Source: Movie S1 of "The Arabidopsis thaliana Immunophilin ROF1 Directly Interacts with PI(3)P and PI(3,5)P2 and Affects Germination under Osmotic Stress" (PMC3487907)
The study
The authors study ROF1, an FK506-binding protein of Arabidopsis thaliana, asking which phosphoinositide lipids it may bind, where it sits in plant cells, and whether it matters under salt and osmotic stress.

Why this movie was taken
It is part of the localisation work. Tobacco (Nicotiana tabacum) leaves were transiently transformed, using Agrobacterium, to express full-length ROF1 tagged with GFP (green) from a 35S promoter. The tissue was treated with 0.25 M NaCl to cause plasmolysis, in which water loss makes the living contents of a cell shrink away from its wall. Live confocal imaging, single panel; scale bar 10 µm. Chloroplast autofluorescence is red in a related figure; whether that channel is included here is not stated. No clock is printed and the frame interval is not given; the paper does not say whether successive frames are time points, focal planes or both, nor when salt was added.

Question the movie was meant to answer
Where is the GFP signal in leaf cells under this salt treatment, and how does it relate to the cell wall and the cell contents?

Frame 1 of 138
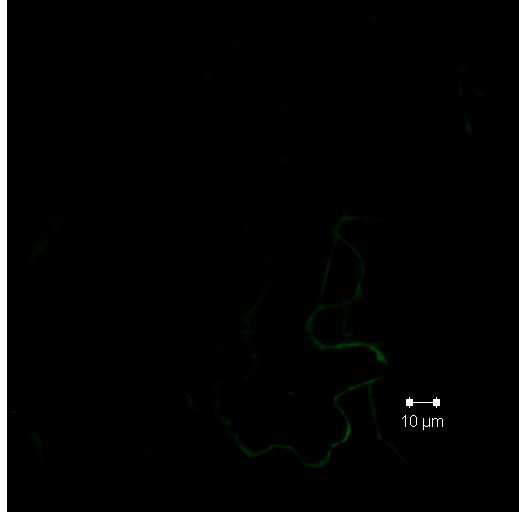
The system is the tobacco leaf epidermis, where the wavy, lobed outlines indicate interlocking pavement cells. In such cells a large central vacuole normally fills most of the volume, and turgor presses a thin layer of cytoplasm and the plasma membrane against the wall. ROF1-GFP at the membrane, in the cytosol or in the wall would therefore look much the same in a turgid cell. Salt can separate these options: 0.25 M NaCl draws water from the vacuole, and if the protoplast pulls away, protein in the living contents should move with it while wall protein stays behind.

Here ROF1-GFP lies in a thin peripheral line that follows the lobes, while the cell interiors are dark, as expected if the vacuole excludes it. The line thickens at some bends, probably where cytoplasm collects. Other cells are much fainter, which fits uneven transient expression, though they may also lie out of focus.

In places the line forks, and a straight strand about 25 µm long closes off a dark pocket. This could be a protoplast edge leaving the wall, a cytoplasmic strand, or a border with a neighbouring cell. With no wall marker, this frame cannot establish plasmolysis or distinguish membrane from cortical cytosol.

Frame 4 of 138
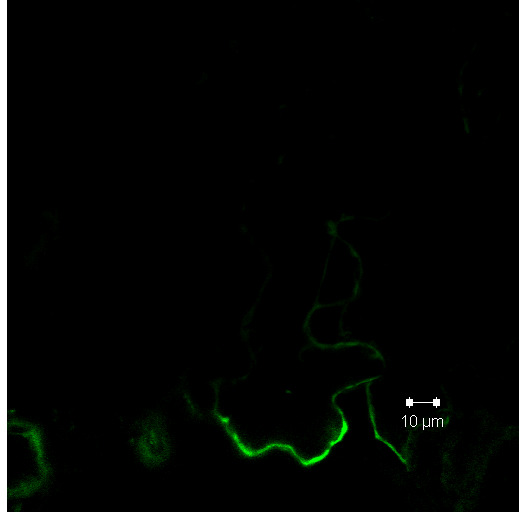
The pavement cells keep almost the same outline, and ROF1-GFP still lies in the thin peripheral layer around dark interiors, so no protoplast has clearly retracted. The sudden brightening is probably not new protein: it affects all the cells in the lower part of the field at once, while the upper part of the same cell stays dim, as when detection is raised midway through a scan.

That extra sensitivity is still informative. The strongly expressing cell's interior stays mostly dark beside its bright edge, which supports exclusion from the vacuole, and neighbours that looked empty now show weak signal, including a hazy ring and patches that may be cell surfaces cut obliquely.

Along the straight strand, a small swelling appears and then is gone, while signal gathers at the fork at its end. This hints at mobile cytoplasm carrying ROF1-GFP, favouring a living strand or protoplast edge over wall, though a slight focus shift could also explain it.

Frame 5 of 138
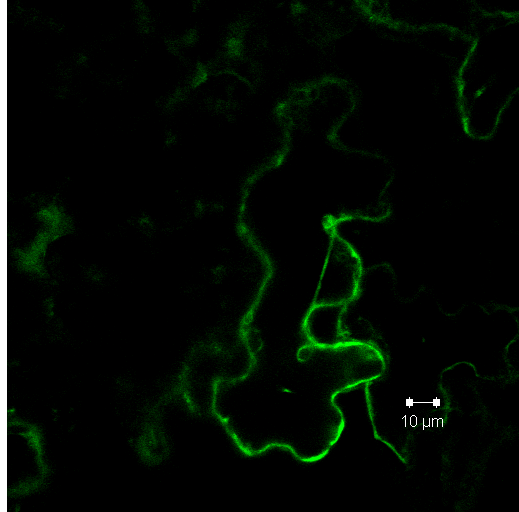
The pavement cell now shows ROF1-GFP as one almost continuous peripheral layer around a dark interior, probably the central vacuole. The protein itself has probably not increased: the upper field has brightened abruptly while the lower lobes keep their brightness and shape, supporting the earlier reading of a detection change partway through the previous scan.

The layer has internal structure. Small dark-centred loops, some about 5 µm across, sit against it, including one projecting into the interior and a rounded one at the fork. The far lobe has a fine mesh. These suggest cytosol wrapping around plastids, small vacuoles or membrane folds, which a protein confined to plasma membrane or wall would not easily produce.

The straight strand and cross-links hold their positions. Wispy signal inside the pocket, beside its curved edge, hints at cytoplasm there rather than empty wall space. That favours a strand or neighbouring-cell border, but plasmolysis remains possible without a wall marker.

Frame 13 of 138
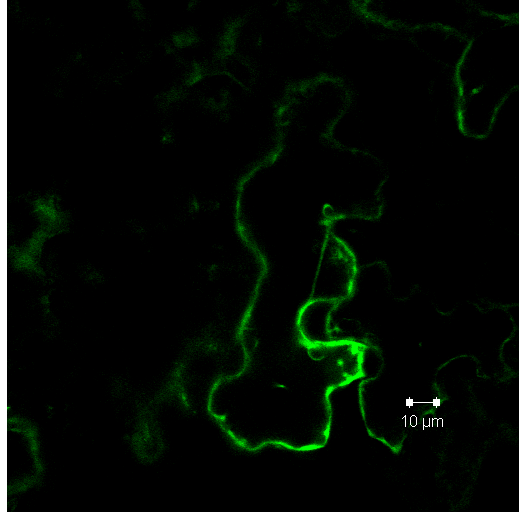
The strongly expressing pavement cell is now plasmolysing: its protoplast is coming off the wall, lobe by lobe. The lower margin flattens gradually, its bulges pulling in by a few micrometres, while the side lobe's tip detaches more abruptly, retreating about 6 µm to a blunt, angular edge. A neighbour is losing water too, its pointed lobe tip withdrawing by about 5 µm. The vacuole is probably losing water to the salt, and taut edges between sharp corners suggest the membrane still clings to the wall at points.

Most ROF1-GFP travels with the living contents, arguing against a mainly wall-bound protein. A faint arc stays along the lobe's old contour, which could be membrane remnants on the wall, some wall-associated protein or a neighbour's cytoplasm. Bright spots inside the shrunken lobe suggest condensed cytoplasm, though ROF1 clustering is possible. The small ring slides along the edge toward this lobe, so it is mobile.

At the pocket, the curved edge keeps its bright lining and gathers labelled folds on its inner side, so the straight line across it is still better read as a cytoplasmic strand than as a retracted protoplast edge.

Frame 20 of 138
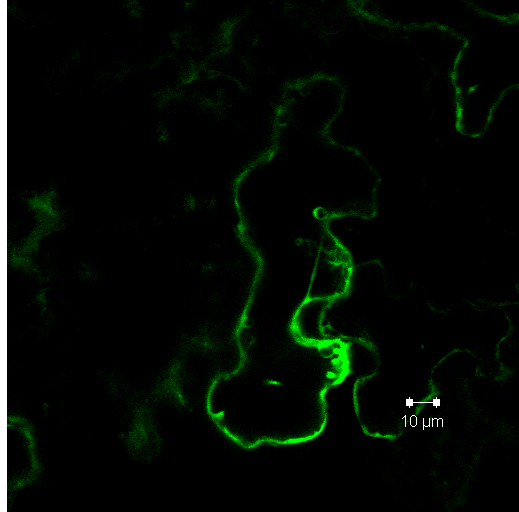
Plasmolysis continues: the strongly expressing cell is losing its remaining holds on the wall, and its edge changes from taut corners to smooth curves. The side lobe withdraws further, widening the dark gap beyond its blunt end from about 7 to 10 µm, and the sharp corner of the lower margin lets go and rounds off. The neighbour's pointed tip pulls in by a further 4 µm or so and flattens, so its membrane is letting go as well.

ROF1-GFP becomes dense in the shrinking lobe, with bright knobs protruding toward the vacuole. Cytoplasm is probably being packed and folded as the vacuole shrinks, though protein clustering remains possible. The ring has slid into this lobe, and another at the fork has rounded up, fitting organelles or small vacuoles wrapped by labelled cytosol.

The faint arc stays in place and now looks continuous with the neighbour's edge. I therefore favour neighbouring cytoplasm over wall-bound ROF1, although membrane remnants could contribute.

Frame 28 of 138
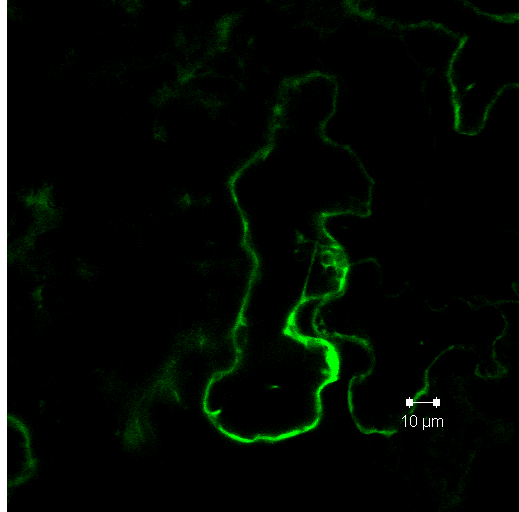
Plasmolysis goes on, now more slowly, and the strongly expressing cell's edge keeps smoothing. The dark gap beyond the retracted lobe widens from about 10 to 13 µm, while the kinked lower margin relaxes into a simple curve, probably because remaining contacts with the wall let go.

Inside the lobe, the ROF1-GFP knobs sink one after another into a dense, even band. That fits fluid cytoplasm spreading along the protoplast edge better than stable protein clusters, though signal this bright can hide internal structure and the focus may have shifted. The ring at the fork disappears abruptly partway through, so the organelle or small vacuole it outlined has moved away or out of the plane.

At the pocket, labelled loops keep rearranging on both sides of the straight strand, and the strand's upper end fades short of the fork. This further favours a cytoplasmic strand over a retracted protoplast edge. The outer arc holds still and remains faint, so most ROF1-GFP continues to move with the cell contents.

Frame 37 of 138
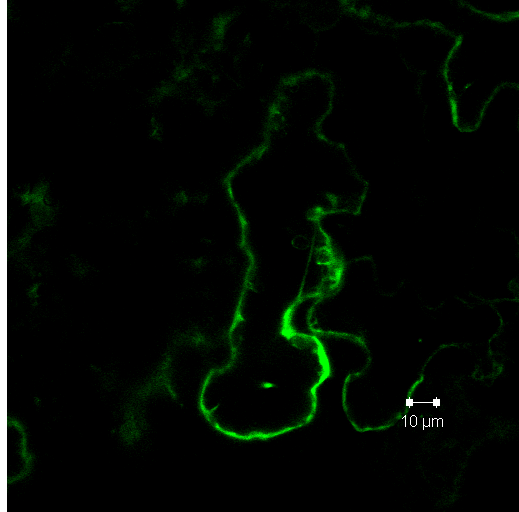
Plasmolysis has slowed to a creep. Allowing for a small drift of the whole tissue, the dark gap beyond the retracted lobe widens only from about 13 to 15 µm, while a corner of the same cell higher up pulls in by roughly 2 µm. The vacuole is probably nearing osmotic balance with the salt, or the remaining wall contacts resist further shrinkage.

The cytoplasm stays more active than the outline. ROF1-GFP now traces a thin-walled ring, about 5 µm across, beside the straight strand on the vacuole side, where there was mainly a hazy patch. New labelled bodies gather at the bend above, and the strand again reaches toward that bend. This strengthens the reading as a strand crossing the vacuole, with organelles or small vesicles sheathed in cytosol nearby.

A dim, lens-shaped body also emerges along the inner edge of the shrunken lobe, possibly a cytoplasmic fold or flattened nucleus. The bright fleck within the vacuole persists and enlarges slightly, perhaps a strand seen end-on.

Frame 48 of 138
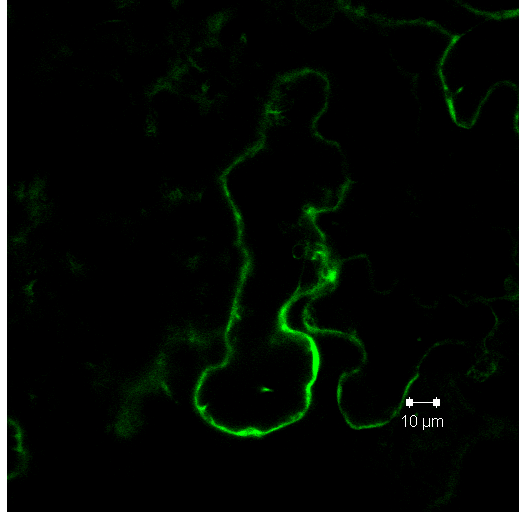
Plasmolysis picks up again, mainly at a new site. The upper side corner of the strongly expressing cell is square at first, then rounds off and withdraws by about 5 µm, allowing for tissue drift. The gap beyond the lower lobe grows only from about 15 to 17 µm as its angular edge becomes convex. My suggestion of near osmotic balance was therefore premature; wall contacts letting go one after another explain the uneven pace better. A short spur still points outward from the lost corner, probably membrane drawn out at a last contact, but no continuous ROF1-GFP line stays along the old outline. Across the lower gap, one or two extremely faint threads are just detectable, possibly Hechtian strands or membrane left on the wall.

The lens-shaped body becomes a hooked fold pointing into the vacuole, then is gone, which makes a nucleus less likely than mobile cytoplasm, unless it left the focal plane. Labelled loops in the pocket condense into a bright clump at its outer edge. The straight strand thins and dims but still reaches the neck, while the ring beside it persists and shifts a few micrometres.

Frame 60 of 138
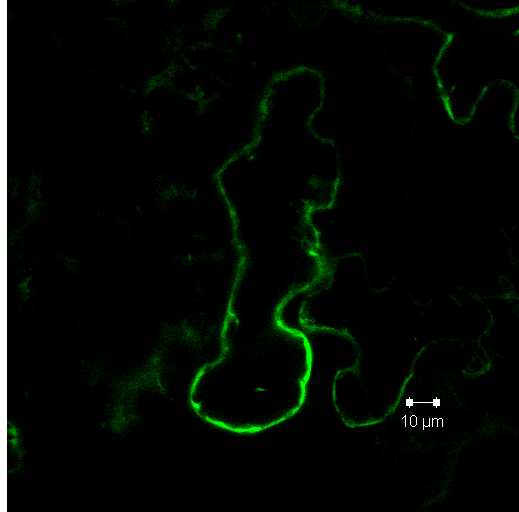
Plasmolysis now has nearly stalled in the lower lobe, where the gap stays near 17 µm once tissue drift is allowed for. The upper side corner still creeps inward, by about 2 µm, and straightens. This fits local wall contacts yielding at different times within one cell.

The cytoplasm keeps reorganising. The bright ROF1-GFP clump at the pocket's outer edge spreads into a diffuse web, as expected of fluid cytosol rather than a fixed protein aggregate. The ring beside it blurs and the straight strand thins to a barely visible line that still runs to the neck, so the strand is losing cytoplasm or tilting out of focus rather than breaking. On the opposite margin, a small knob extends into a hook about 4 µm long pointing into the vacuole, probably a cytoplasmic fold or new strand.

Inside the neighbour's lobe, a very faint straight thread now seems to span the outline. If real, it supports living cytoplasm there, and hence my reading of the outer arc as the neighbour's edge.

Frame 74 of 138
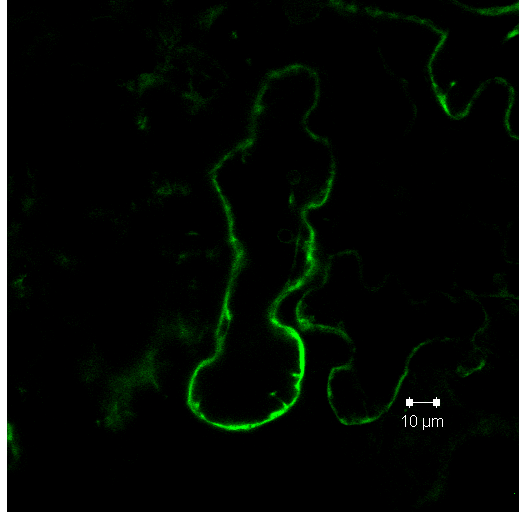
Plasmolysis now works mainly at the bend above the pocket, while the lower lobe barely moves. The strongly expressing protoplast pulls in there by roughly 4 µm after allowing for tissue drift, and its hazy bulge resolves into a bright edge and a separate faint line with a dark gap between. The faint line runs on into the neighbour's outline, so it is probably that cell's edge rather than ROF1-GFP left on the wall.

The vacuole's fleck proves to belong to a cytoplasmic strand: a thin thread first joins it to the lobe's margin, then shortens, carrying the bright tip about 6 µm toward the margin as signal thickens at its base. This suggests strand cytoplasm draining into the periphery, though the strand may also tilt. The opposite hook closes into a narrow loop, probably cytosol around an organelle or small vacuole.

Beside the bend, the straight strand brightens again along most of its length, having stayed faintly traceable throughout, and the ring next to it sharpens to about 5-6 µm across. A second ring appears nearer the upper corner. A strand that refills or returns to focus fits better than one that broke and re-formed.

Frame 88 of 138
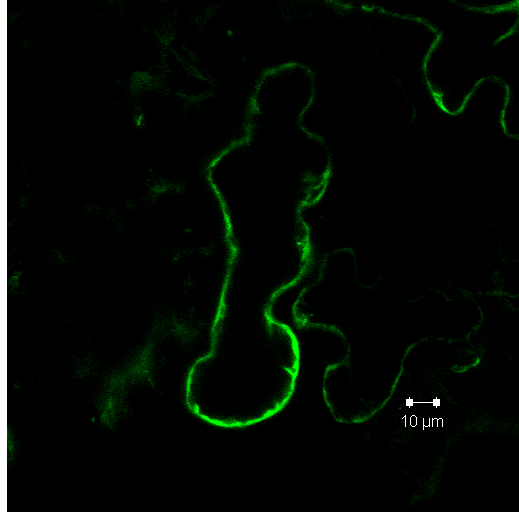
Plasmolysis has all but paused in this plane: once tissue drift is allowed for, the strongly expressing protoplast keeps its lobe, neck and upper corner almost unchanged. The vacuole may be nearer osmotic balance, though the earlier pause ended when another wall contact yielded.

The cytoplasm stays active inside this steady outline. The strand fragment in the lobe briefly brightens and loses its visible thread, then moves about 4 µm onto the margin within a few frames and disappears there. That movement fits strand cytoplasm draining into the periphery better than tilting out of focus. A separate short stub farther along the lobe's side margin stays throughout. On the opposite side, the narrow loop flattens into one thin line.

Near the upper bends, the free rings and thin strand disappear while ROF1-GFP builds a mesh of loops against the cell edge, so strand material and the bodies it sheathes have probably joined the peripheral layer. Such mobile folds fit cytosolic ROF1 around organelles or small vacuoles, without excluding a membrane-bound fraction.

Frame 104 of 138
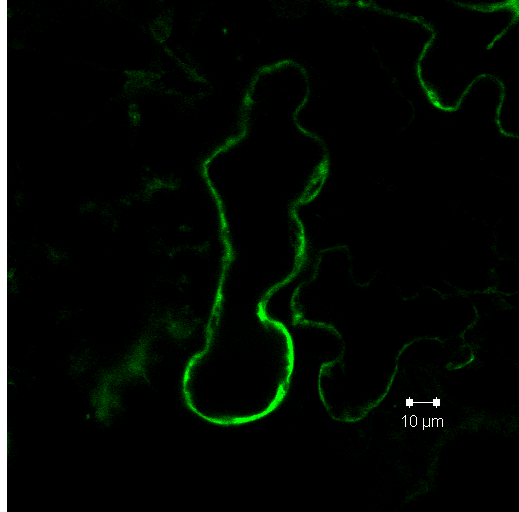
Plasmolysis remains nearly paused, with the lobe keeping its size and its gap from the neighbour. Only the neck edge beside it may ease inward, by 1-2 µm after allowing for tissue drift.

Inside this stable outline, a cytoplasmic strand appears and then is lost. A spur grows at the neck and, with the stub that has persisted on the lobe's side margin, is briefly linked by a thin ROF1-GFP thread, about 20 µm long, across a corner of the vacuole. The link breaks, and both stubs shorten as a bright clump forms at the neck. The strand has probably come apart and drained into the peripheral cytoplasm at both ends, although its middle could have left focus first. The standing stub looks like the anchor from which the strand was drawn out or made visible again.

Near the upper bends, the mesh of loops tightens into one slender loop and a simpler band. Such folding and merging fit mobile cytosol, possibly around a small vacuole or organelle.

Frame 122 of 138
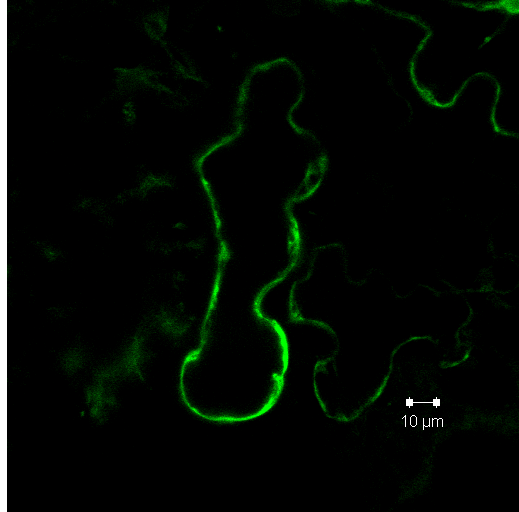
Plasmolysis stays paused: apart from drift shared by the whole tissue, the lobe keeps its width and its gap from the neighbour. Cytoplasm is still being redistributed along this steady protoplast edge. The ROF1-GFP clump at the neck, where the broken strand had drained, fades gradually while the adjoining side of the lobe becomes brighter and more sharply bounded. The lobe's base thins, and signal gathers at the opposite shoulder and in a small knob on the side margin. I read this as streaming of mobile cytosol, since a wall-fixed protein should not shift this way, although small focus changes could add to it.

Near the upper bends, the slender loop opens into two or more dark-centred compartments, so its contents, perhaps small vacuoles or plastids, have not simply merged into the peripheral layer.

In another cell, a tapering strand thins to a faint thread with a bright bead, suggesting that strands are also draining there, or leaving the focal plane.

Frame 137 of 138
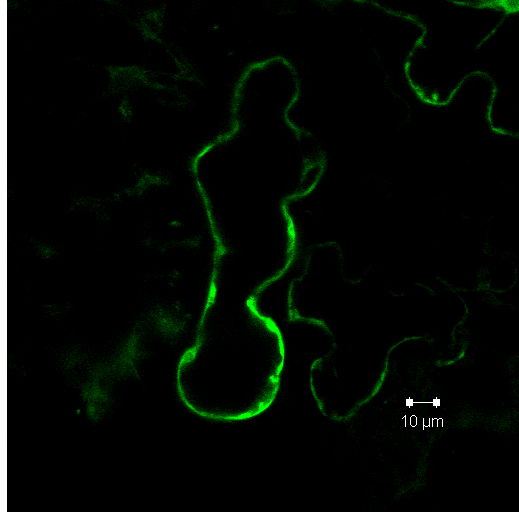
Plasmolysis stays paused while the strongly expressing cell keeps moving cytoplasm around a nearly fixed protoplast edge. After allowing for drift, the lobe holds its shape, and only the neck sharpens and may ease inward by about 1 µm. ROF1-GFP, which had faded at the neck, gathers there again as the long bright band on the adjoining lobe side breaks into shorter patches, and a compact spindle condenses on the opposite margin. The side knob swells into a rounded protrusion a few micrometres across, then subsides, fitting a transient cytoplasmic fold or strand base better than a stable ROF1 aggregate.

Near the upper bends, the compartments give way to a more open loop. In the other cell, the strand is straight and continuous again without its bead, so my suggestion that it was draining now looks wrong.

Across the vacated gap, two extremely faint threads converge from the lobe's edge on the neighbour's, near where the lobe's lower flank had lain. They resemble Hechtian strands, though residue on the wall could look the same. Overall, ROF1-GFP follows the living contents and is excluded from the vacuole; its mobility points to substantial cytosolic protein, without ruling out a plasma-membrane fraction.

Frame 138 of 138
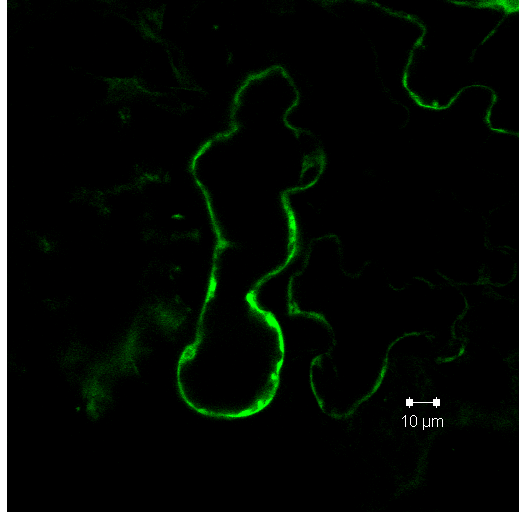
Plasmolysis shows no real advance here: the strongly expressing protoplast keeps its lobe width, its neck and its gap from the neighbour. Its upper end seems to shorten by several micrometres, but other cells at the same level shift the same way, including the wavy edge of a separate cell and faint patches. This is therefore most likely tissue movement during the scan rather than a protoplast pulling off its wall.

Cytoplasm changes only slightly along this steady edge. The ROF1-GFP swelling at the lobe's shoulder shows a clearer dark centre, a few micrometres across, so it is probably labelled cytosol around a plastid or small vacuole rather than a solid protein cluster. The spindle on the same margin, the neck clump and the side knob all persist, so these pools of cytoplasm last at least one frame. ROF1-GFP still outlines the living contents. The vacuole is dark, and the space beyond the lobe is almost dark, crossed only by the two extremely faint threads.

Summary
Turgor from the central vacuole holds each pavement cell's thin cytoplasm against its wall. Salt draws out water, so the protoplast shrinks and shows whether ROF1-GFP belongs to the wall or the living contents. Frame numbers are the only time available.

In frames 1-5, ROF1-GFP outlined lobed cells with dark interiors; the brightening then was probably a detection change. By frame 13, the strongly expressing protoplast was leaving its wall. Its side lobe withdrew, widening the gap to the neighbour's edge by about 10 µm between frames 13 and 48, while corners rounded as wall contacts apparently yielded. The adjacent cell's lobe tip withdrew by about 10 µm as well, mostly by frame 28. Other bends of the bright cell retracted at frames 37-74. From about frame 88 its outline nearly stabilised.

Cytoplasm kept moving throughout: labelled rings slid, clumps spread, and strands thinned, refilled, linked and broke, although focus changes may contribute. At frame 138, ROF1-GFP still lined the shrunken protoplast.

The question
ROF1-GFP lies mainly in the living contents, in the peripheral layer and strands of cytoplasm, with little or none in the vacuole. Frames 13-48 show this best: as the protoplast retracts, most signal moves with it, and the vacated space is almost dark at frames 104 and 138, apart from extremely faint threads. The faint outer arc runs into a neighbour's outline, so it is probably that cell's edge.

The movie therefore answers partly. It argues clearly against a mainly wall-bound protein, and mobile signal around dark-centred bodies supports a cytosolic pool, in line with the cytoplasmic ROF1 reported in unstressed Arabidopsis (PMC8496721). Without wall or membrane markers, it cannot exclude plasma-membrane ROF1 or faint wall residue. Without an untreated control, it cannot show whether salt relocates ROF1.

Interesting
1. Plasmolysis is uneven in time and place: the bright cell retracts lobe by lobe with pauses (frames 13-74), while its neighbour's tip lets go early, mostly between frames 9 and 28. Local wall adhesion could set the order, and salt access could differ between cells. I am confident of the pattern, not the cause. Timed salt steps with a wall stain, in cells expressing ROF1-GFP or free GFP, would test this.

2. ROF1-GFP outlines dark-centred bodies, some about 5 µm across, along the edge and beside strands (frames 20, 48, 74 and 138). They may be plastids, small vacuoles, or vacuolar bulbs, which are mobile spheres 1-10 µm wide made of folded tonoplast enclosing cytoplasm (PMC4411111). I am moderately sure of the sheathing, unsure of their identity. Chlorophyll imaging, a tonoplast marker and z-stacks would identify them.

3. One or two extremely faint threads cross the widened gap (traceable over frames 44-62, clearer at 104-138), near where the lobe's lower flank had lain. They could be Hechtian strands, thin links from membrane to wall that contain cytoplasm or ER and are few in plasmolysed tobacco BY-2 cells (PMC7284614), or membrane or protein left on the wall. I favour Hechtian strands with low confidence. A plasma-membrane marker, a wall stain and free GFP as a control would decide.

